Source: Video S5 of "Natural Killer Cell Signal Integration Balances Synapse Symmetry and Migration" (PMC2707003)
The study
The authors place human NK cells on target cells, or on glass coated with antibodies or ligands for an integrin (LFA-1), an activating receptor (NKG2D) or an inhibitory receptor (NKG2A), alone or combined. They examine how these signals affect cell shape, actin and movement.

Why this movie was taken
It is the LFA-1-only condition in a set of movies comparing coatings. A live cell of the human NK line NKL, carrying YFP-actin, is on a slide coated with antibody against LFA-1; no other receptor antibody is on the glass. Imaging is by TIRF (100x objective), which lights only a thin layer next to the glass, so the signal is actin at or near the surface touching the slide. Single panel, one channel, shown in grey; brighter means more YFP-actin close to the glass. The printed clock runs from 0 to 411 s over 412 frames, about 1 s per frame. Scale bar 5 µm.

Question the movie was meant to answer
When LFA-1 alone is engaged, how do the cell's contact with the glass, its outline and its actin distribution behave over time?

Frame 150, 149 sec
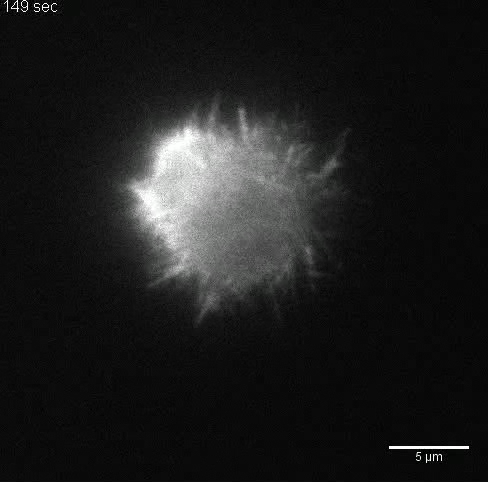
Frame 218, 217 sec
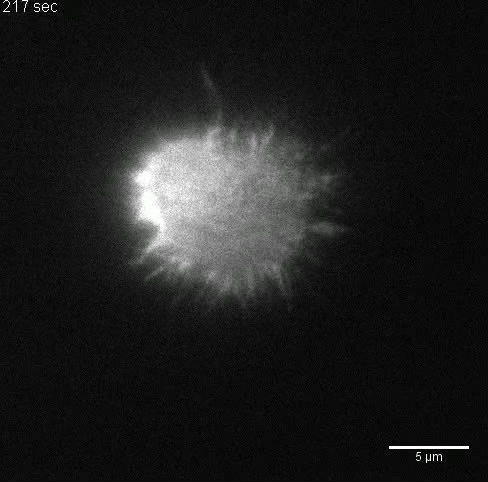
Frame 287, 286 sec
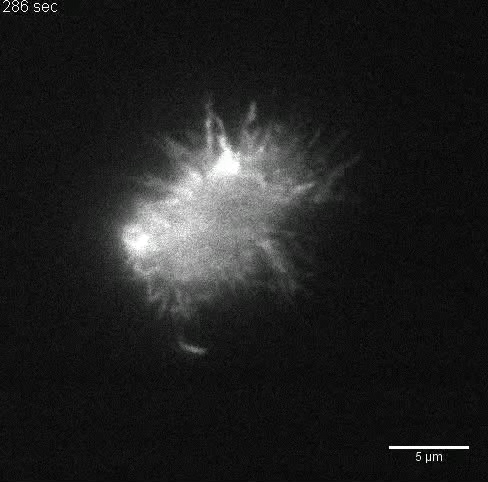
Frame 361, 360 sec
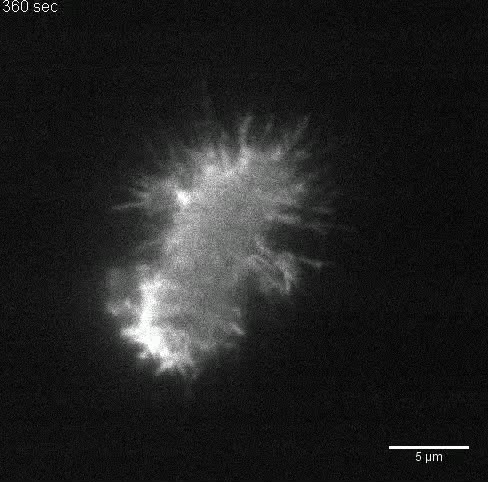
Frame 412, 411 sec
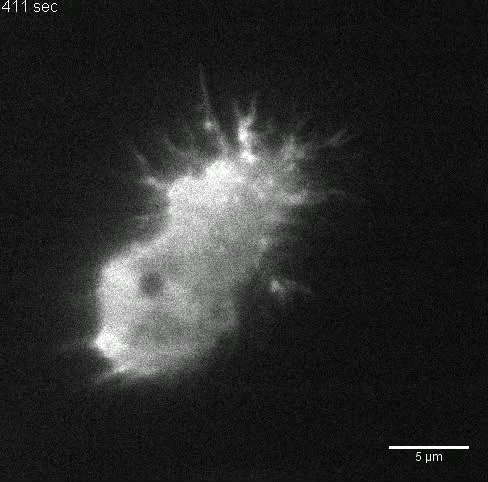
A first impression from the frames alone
The actin rhythm may keep its timing through the cell's change of shape. Frames: clear rim waves stop after about 231 s as the round contact becomes angular, yet bursts on the lobe side at about 328, 344, 360, 377 and 395 s are again 16-18 s apart. Inference: counting on from 224 s in 17 s steps gives about 326, 343, 360, 377 and 394 s, close to those bursts, and 258 s, when the left wedge is bright. This would fit a cell-wide timer that outlasts the local geometry, rather than a wave whose period is set by its path round the rim. Events near 248, 285 and 300 s do not fit, and a small error in period accumulates over six silent cycles, so chance agreement is quite possible.

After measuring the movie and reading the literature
Actin rhythm returns in the cell's new lobe
In one natural killer cell on anti-LFA-1 glass, actin flares at the rim about every 17 seconds, becomes too weak or irregular to time while the cell changes shape, and returns at a similar spacing in a new lobe, but the movie cannot show that one clock kept time through the gap.

The test the timer idea needs, phase carried across the shape change, came out no better than chance, and its mechanism cannot be tested because no upstream reporter was imaged. Everything below concerns one NK cell.

The cell shows a real recurrent brightening of actin along its lower-left rim. Frames appear to be individually contrast-stretched, so I measured rim brightness relative to the core of the same frame. Ten flares from 68 to 225 s fit a period of 17.29 +/- 0.11 s.

What follows is partly as the reader described. The rhythm does not end at 231 s: weaker flares follow at 245 and 262 s. No period is detectable in 232-320 s, but a rhythm at half strength would often be missed, so silence is not shown. In the lobe, bursts come near 327, 342, 360, 377 and 396 s, mean gap 17.0 s. Six of eight gaps after 225 s are 15-20 s; two are much longer. The lobe rhythm is significant over 320-412 s in three of three sectors, yet in none over 320-357 s, and spectra give 15.0-16.25 s rather than 17.3 s. It therefore rests mainly on the last three bursts.

Did the cell keep time? The lobe train leads the extrapolated rhythm by 2.6 s, matched by random starts 30 % of the time. Four of eight later events fall within 3 s of schedule, against 35 % expected by chance. Offsets run from +3 through +6 to -3 s, and another detector reverses the final sign. Ordinary jitter would blur phase by about 4 s, so the movie cannot separate a clock from a restart.

The period is probably not a lap time: perimeter grew by about 30 % with slope 0.05 s/um (95 % -0.27 to 0.30; a lap predicts 0.43), though without the first interval the exclusion is marginal. Local recovery kinetics fit best (0.55); a phase-keeping timer gets 0.08.

Zero of four other TIRF movies shows a significant period, in an insensitive test. The paper's text and Figs 2-4 do not report the rhythm. The nearest paper opened, on Dictyostelium actin oscillators, already shows a period independent of pattern; what is new is one NK-cell example. A longer recording with Cdc42 or lipid and membrane markers would test phase.

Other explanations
1. Cell-wide timer holding phase. For: mean lobe offset only -2.6 s. Against: 4 of 8 events within 3 s versus 35 % by chance; offsets move from +3/+6 to -3 s; a perfect clock predicts SD 1.65 s at 360 s, so -3 s is about 2 SD off. Phase drift alone gives SD about 4 s, so the test has little power. Probability 0.08.

2. Period is the lap time round the rim. For: directional spread on the left in some cycles; the perimeter test excludes it only narrowly. Against: interval did not lengthen with perimeter; lower sectors flare nearly together (lag 0-1 s); the right side shows no clear lap. Probability 0.10.

3. Irregular lobe bursts that look rhythmic. For: 0 of 3 sectors significant at 320-357 s; 1 of 12 fixed sectors at 322-412 s. Against: 3 of 3 broader sectors significant at 320-412 s, and random gaps match the evenness in only 3-4 %. Probability 0.20.

4. Display scaling or TIRF height flutter. For: apparent frame-by-frame contrast stretching, no membrane marker. Against: within-frame ratios and locally structured bursts. Probability 0.07.

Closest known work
Nearest opened: PMC4758609 (passages), Dictyostelium. Whole-cell F-actin oscillations (12.9 +/- 3.2 s) and waves round the perimeter (10-20 s) share a similar period; synchrony changes while period does not. Same: seconds-scale rim actin rhythm with period independent of pattern. Differs: organism, Gbeta sequestration, no new lobe.

PMC13281794 (passages): mast-cell Cdc42/lipid waves; period scales with size in mitosis, no similar scaling found in interphase. Differs: ventral waves, no lobe.

PMC11378572 (passages): mast-cell Cdc42/formin waves continue when actin waves are suppressed, so an upstream oscillator is plausible. Differs: drug-treated mast cells.

PMC7380942, PMC3206032: seen in search only, not opened. Searches showed no periodic LFA-1-triggered NK actin rhythm; openly licensed papers only.

Left as new: the example itself, one NKL cell on anti-LFA-1 with a similar spacing before and after a shape change.

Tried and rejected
Whole-frame mean and core intensity: unusable, frames appear individually contrast-stretched. Front speed: irregular; its largest peak is the detached wedge joining the mask at 252 s. Hot area and 95th percentile: follow later left-rim peaks and give a different phase offset, kept as a sensitivity check. Alternative early event sets: lobe offset -1.6 to -4.1 s. Fixed 12-sector test: too insensitive for a strong negative. The claim that the middle is silent: dropped, because a half-amplitude rhythm would often be missed.

